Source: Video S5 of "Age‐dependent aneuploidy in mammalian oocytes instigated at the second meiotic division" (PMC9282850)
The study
The authors film the second meiotic division in live oocytes from aged (47–50 weeks) C57BL/6NCrl female mice, follow individual chromosomes, and compare them with oocytes from young adults (11–13 weeks).

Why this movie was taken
It is one of five example movies of different chromosome behaviours in oocytes from aged mice. Oocytes arrested at metaphase II were artificially activated with strontium chloride (10 mM, 37°C) so that they continue division. Red is chromosomes (H2B-mCherry); green is centromeres (CENP-C-EGFP, from injected mRNA). Blue spheres were added by the authors to mark the two sister centromeres of one chromosome, which they call misaligned; the printed label reads "Segregation with misaligned chromosome". Spindle microtubules are not labelled. Single panel, confocal imaging of 17–19 z-sections 1 µm apart, every 1.5–3 min. The clock is min:sec relative to anaphase II onset (0), defined as the first frame in which sister centromeres start to move apart; it runs from −43:23 to 18:16. Scale bar 10 µm.

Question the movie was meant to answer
Where are the marked chromosome and its two sister centromeres over time, compared with the other chromosomes, before and after anaphase II onset?

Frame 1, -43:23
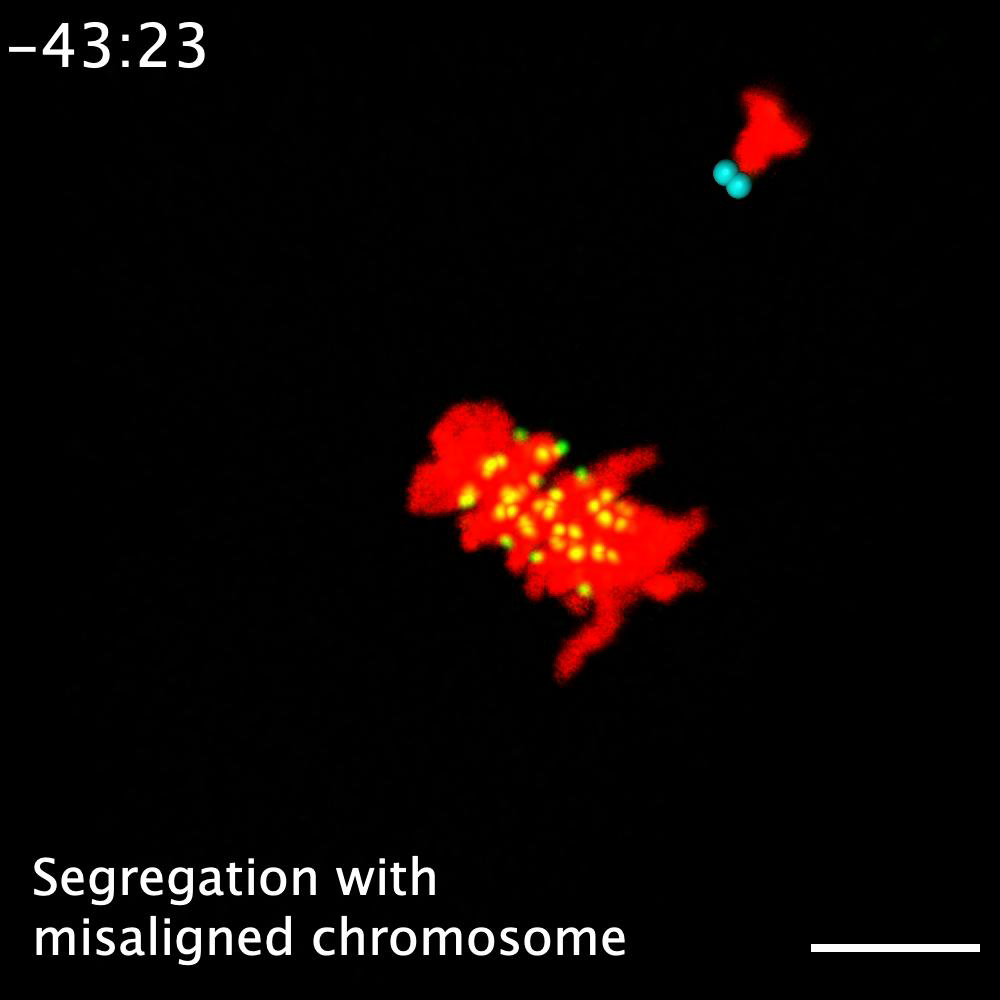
This is a mouse egg in meiosis II, in which each chromosome is a pair of sister chromatids held together by cohesin near the centromere. Normally sister kinetochores attach to opposite spindle poles and the chromosomes line up at the equator. Emi2 holds the egg there by restraining the APC/C. Strontium mimics the fertilising calcium signal, which leads to Emi2 destruction; the APC/C then frees separase to cut the remaining cohesin, and sisters part. In other work, oocytes from aged mice have lost much of their cohesin. The experiment asks what happens to one chromosome outside the plate when the rest divide.

Here, 43 min before anaphase, the egg is still in metaphase II: most chromosomes form a plate, with CENP-C spots, many in close pairs, clustered along its middle and chromosome arms projecting outward. The marked chromosome lies about 22–23 µm from the plate's centre, approximately along the axis perpendicular to it. In other mouse eggs early in meiosis II the spindle pole lies about 15 µm from the centre (PMC6680117), so this chromosome is probably beyond a pole, though the unlabelled microtubules leave this unproven. Its sister centromeres remain about 1 µm apart, so they have not separated widely. They sit side by side on the end facing the plate, with the arms pointing away, an arrangement that does not suggest pulling toward opposite poles. Whether either kinetochore is attached cannot be told.

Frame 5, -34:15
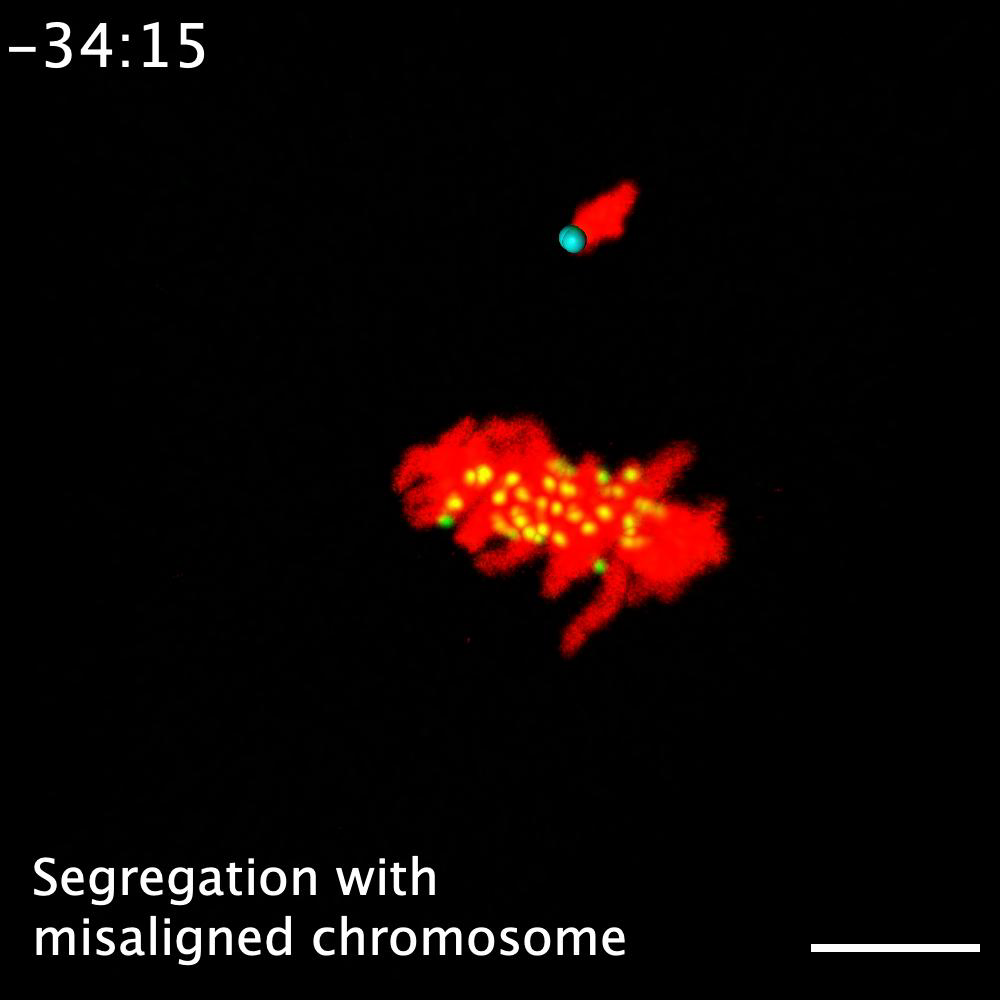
The marked chromosome moves toward the rest of the chromosomes with its centromeres leading and arms trailing, as expected if its kinetochores are being pulled along microtubules, probably toward the nearer spindle pole. Its distance from the plate centre falls from nearly 23 to about 16 µm by −36:32 and then stops changing. That is close to 1 µm/min, the speed reported for distant chromosomes early in meiosis II in other mouse eggs (PMC6680117). It halts at roughly the distance where those eggs have a spindle pole, which fits a pull that ends there. Dynein or shortening kinetochore fibres could provide it, but the movie shows neither, and passive transport by cytoplasmic flow remains possible.

Part of its sideways travel has another source: the metaphase plate turns, and the line joining plate and chromosome swings in the same sense by a roughly similar angle. A rotating spindle may be carrying an attached chromosome, but the whole egg turning would carry an unattached one equally well, so this does not settle attachment.

The sister centromeres stay together, sometimes overlapping in projection, with no sign of opposing tension. In the plate, CENP-C spots remain along the middle, so sisters have not begun to part.

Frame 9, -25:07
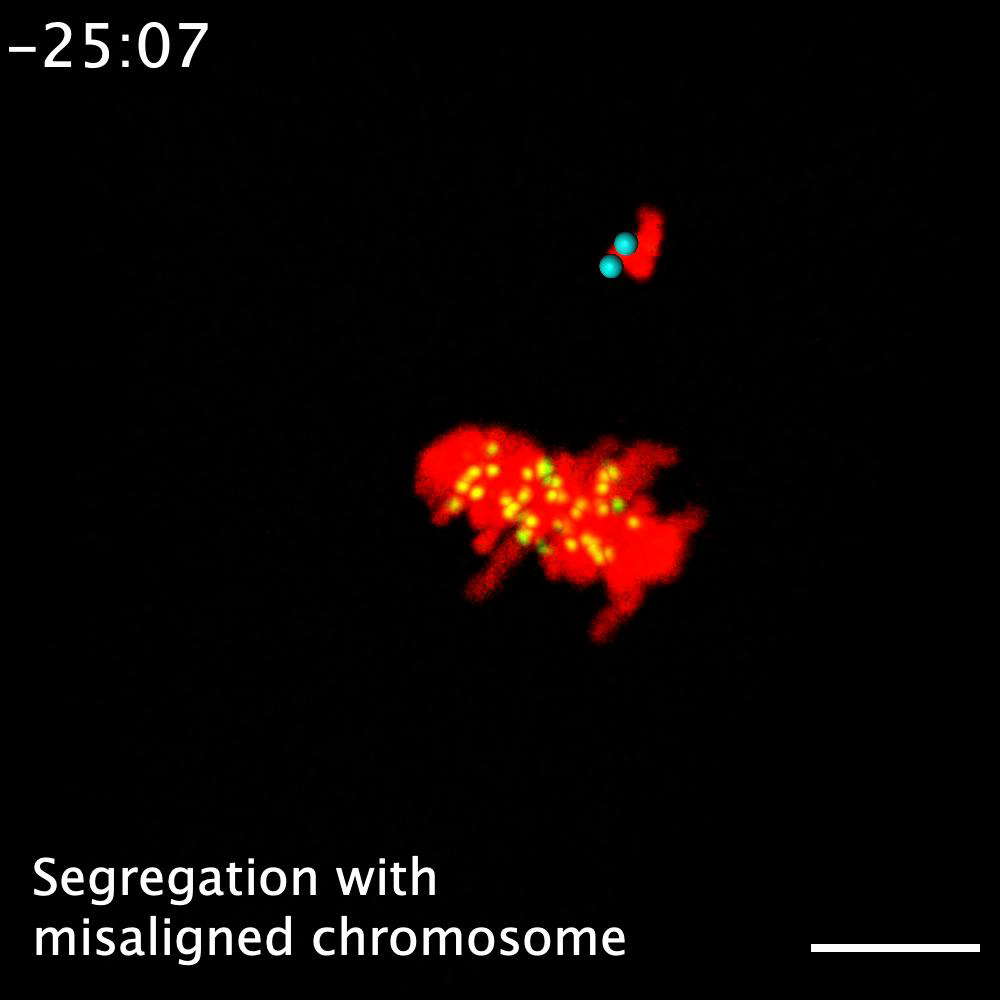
The marked chromosome has stopped approaching the plate. It remains about 15.5–16 µm from the plate's centre, so whatever brought it inward has probably met a balance, perhaps because its kinetochores are near a spindle pole, which lies about 15 µm from the centre early in meiosis II in other mouse eggs (PMC6680117). After −31:58 the plate's turn reverses by several degrees and the chromosome swings back with it. That again fits carriage by a turning spindle, or rotation of the whole egg.

What also changes is its orientation. The sister centromeres, overlapping at first, come apart steadily in projection to about 1.6 µm, one nearer the plate and the other farther away, while the arms swing from trailing behind to lying alongside. In that earlier study bi-oriented sisters at metaphase II sit about 1.6 µm apart, against 0.5 µm before they are stretched. One sister may therefore have gained an attachment facing the plate, putting the pair under opposing pulls that weakened cohesin would resist poorly. A pair already loosened by age and merely rotating out of the viewing axis would look the same, so tension is not proven.

In the plate, CENP-C spots stay along the middle, so this precedes anaphase.

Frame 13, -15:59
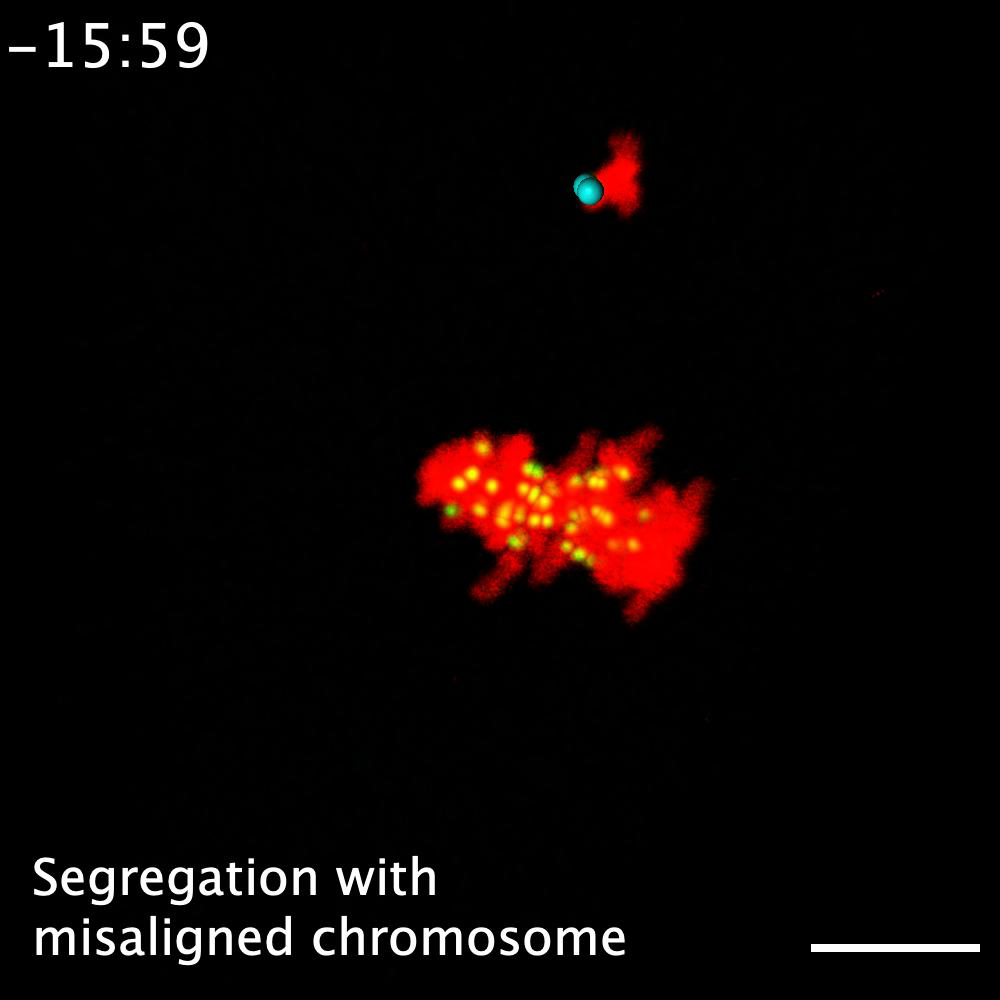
The marked chromosome loses much of the ground it had gained, retreating from about 15–16 µm to 19 µm from the plate's centre. It does so in two outward steps separated by a pause. My earlier suggestion that it had reached a balance near a spindle pole therefore looks too strong: whatever holds it there is weak or changing. Microtubule pushing on the arms, a turnover of kinetochore attachments or cytoplasmic flow could each move it outward; tilting in depth could add to the apparent change. Its main sideways shift comes with the first step, as the plate also turns by several degrees in the same sense, so carriage by a turning spindle or egg can still explain that part. Rotation cannot explain the outward retreat.

Its sister centromeres draw closer, widen again to about 1.6 µm, then nearly overlap. This favours a tumbling pair over lasting opposing tension, and they have not permanently separated. They now face sideways rather than leading toward the plate.

The other chromosomes keep their CENP-C spots along the plate, with no collective separation into two sets yet.

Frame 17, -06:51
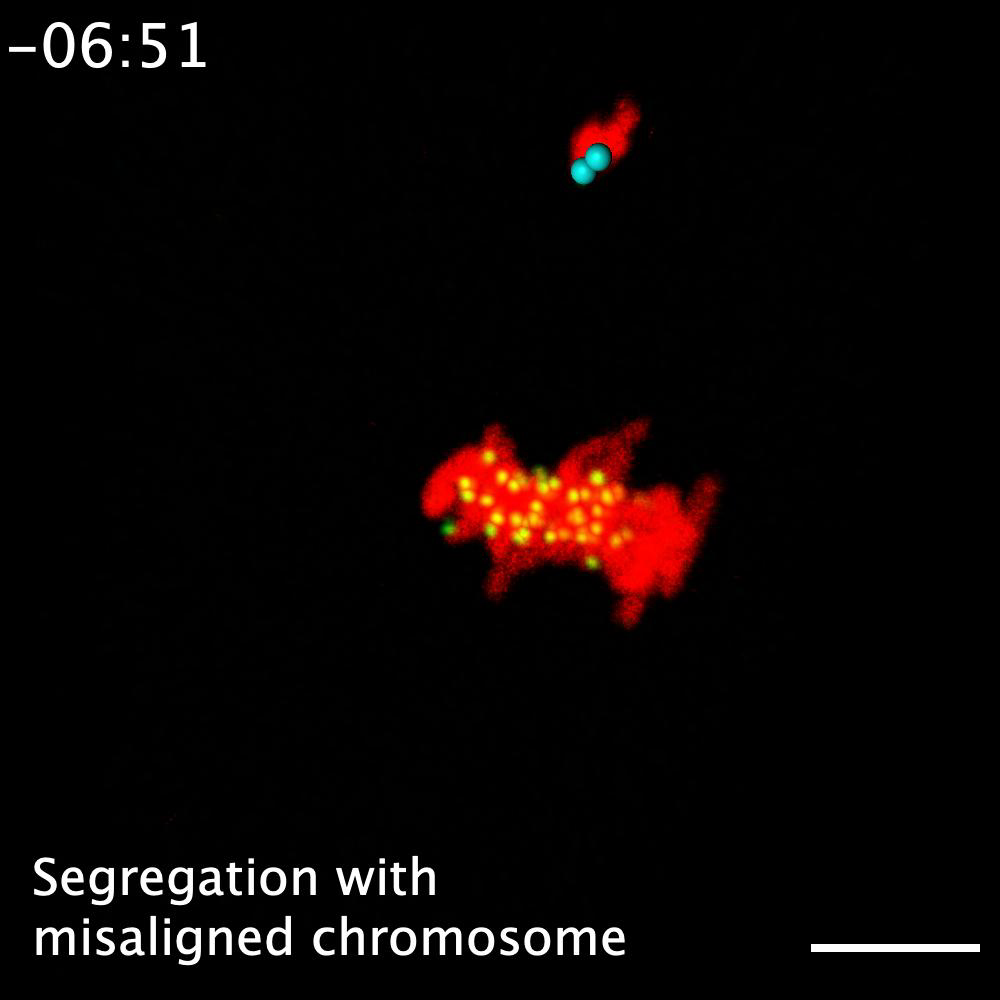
The marked chromosome drifts back out almost to its starting distance, so its earlier approach has brought no lasting progress toward alignment. Its centromeres move from about 19.5 to 22 µm from the plate's centre in the first step, stay there, then ease back to about 21 µm. The plate barely turns, so this movement belongs to the chromosome itself. Weak or lost kinetochore attachment, pushing on the arms or cytoplasmic flow could explain the retreat.

The chromosome then reorients: its centromeres swing from the side to face the plate, with the arms trailing outward. The slight final return fits a renewed pull from the spindle, but is too small to prove one. The sister centromeres, nearly overlapping at first, settle about 1.2 µm apart, within their earlier range; they remain paired.

The other chromosomes keep their CENP-C spots in a central band. By the authors' clock, anaphase is under 7 min away, leaving little time for this chromosome to align.

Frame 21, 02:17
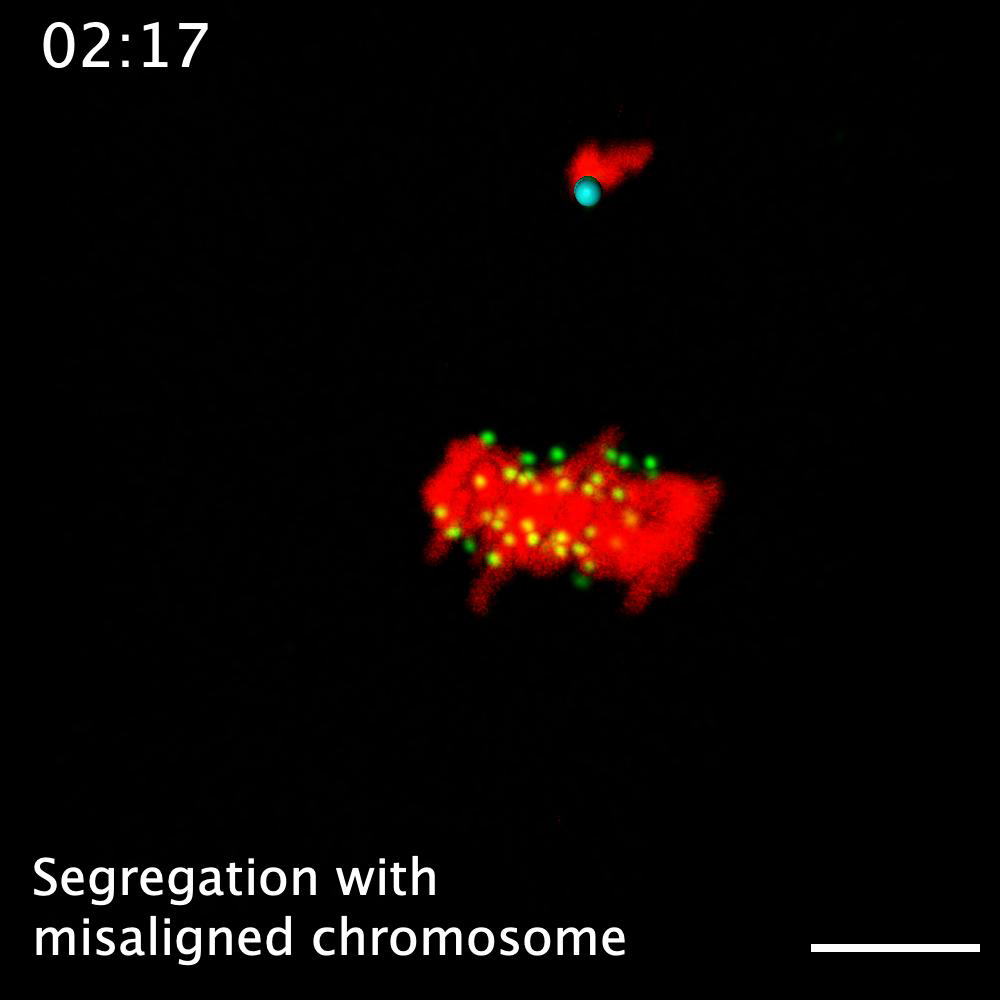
The egg enters anaphase II with the marked chromosome still far from the plate. From 0:00, CENP-C spots begin to spread toward both faces of the plate, and by 2:17 they form two loose bands about 4 µm apart. About a quarter already lie beyond the densest chromatin while the arms still overlap between the bands, as expected when separase cuts centromeric cohesin and kinetochore fibres pull the sisters poleward.

The marked chromosome regains only 1–2 µm, mostly before onset, and stays about 19 µm from the plate's centre. Its centromeres face the plate and its arms trail, consistent with a weak inward pull. Its sister centromeres overlap almost completely, so they do not part in projection, although separation in depth could be hidden. Their cohesin may also be cut, but without opposing pulls they could stay together.

One misaligned chromosome therefore did not prevent anaphase. The spindle checkpoint still works in mouse eggs at this stage: it blocks strontium-treated eggs when nocodazole removes their microtubules (PMC8013787). One or two unattached kinetochores may signal too weakly in so large a cell, as argued for meiosis I (PMC6513798), or both sisters may have satisfied it by attaching to the same pole.

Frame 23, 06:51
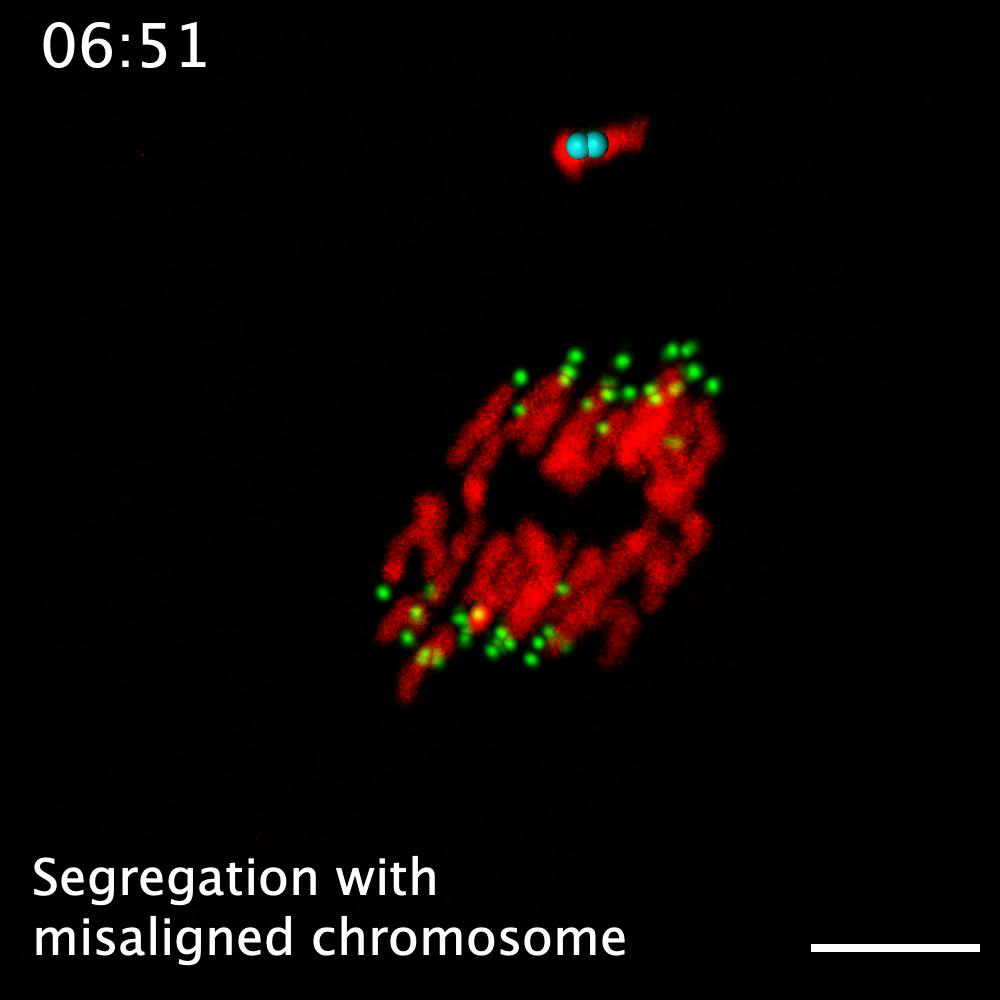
The egg pulls its sister chromatids into two sets while the marked chromosome takes no visible part. Most plate CENP-C spots now lead toward the two poles with arms trailing, as expected if kinetochore fibres and spindle elongation both drive segregation. The bands move from about 4 to 8 to 17 µm apart, so separation speeds up. A gap opens between the sets, though some chromatin still spans it at the flanks, perhaps as trailing arms. The sets also shift sideways in opposite directions, probably as the spindle begins to rotate, as known in other mouse eggs.

The marked chromosome's centromeres move 2–3 µm outward, partly because the chromosome turns: they now lie over the chromatin instead of facing the spindle. This weakens my earlier suggestion of an inward pull. The sisters go from overlapping to about 1 µm apart, within their pre-anaphase range, so they remain together. Even if separase has cut their cohesin, nothing appears to pull them apart. The nearer set approaches them but remains roughly 14 µm away.

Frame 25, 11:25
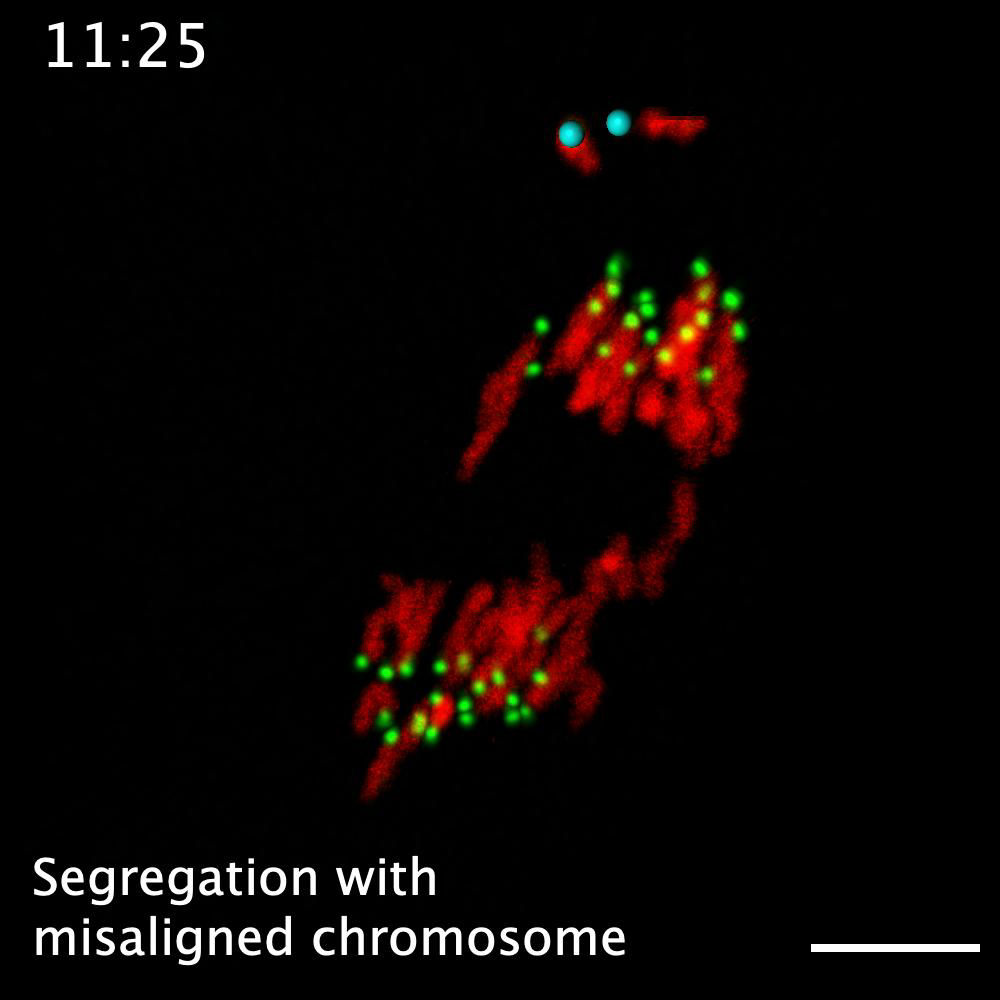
The marked chromosome now splits into two chromatids, so its cohesion, too, has ended. Its centromeres part steadily from about 1 to 2 to 3 µm, beyond their pre-anaphase range of about 1.6 µm, and a gap opens in the chromatin between them. Separase has probably cut this cohesin as well; in other mouse eggs an active APC/C separates sister centromeres even without spindle tension (PMC8013787). They separate obliquely, roughly 50° away from the line joining the two main sets, and both stay on the same side of the division. One chromatid's centromere faces its sister while its arms lie outward in the direction it moves, the reverse of a kinetochore-led pull. Drift or pushing on the arms after cohesin loss is therefore more likely than segregation to opposite poles, though weak microtubule pulls cannot be excluded.

The other sisters keep separating, their centromere bands moving from about 17 to 25 µm apart, more slowly than before. The last trailing strand on one flank thins and breaks contact with the nearer set. That set comes within about 12 µm of the two loose chromatids, both still beyond its poleward side.

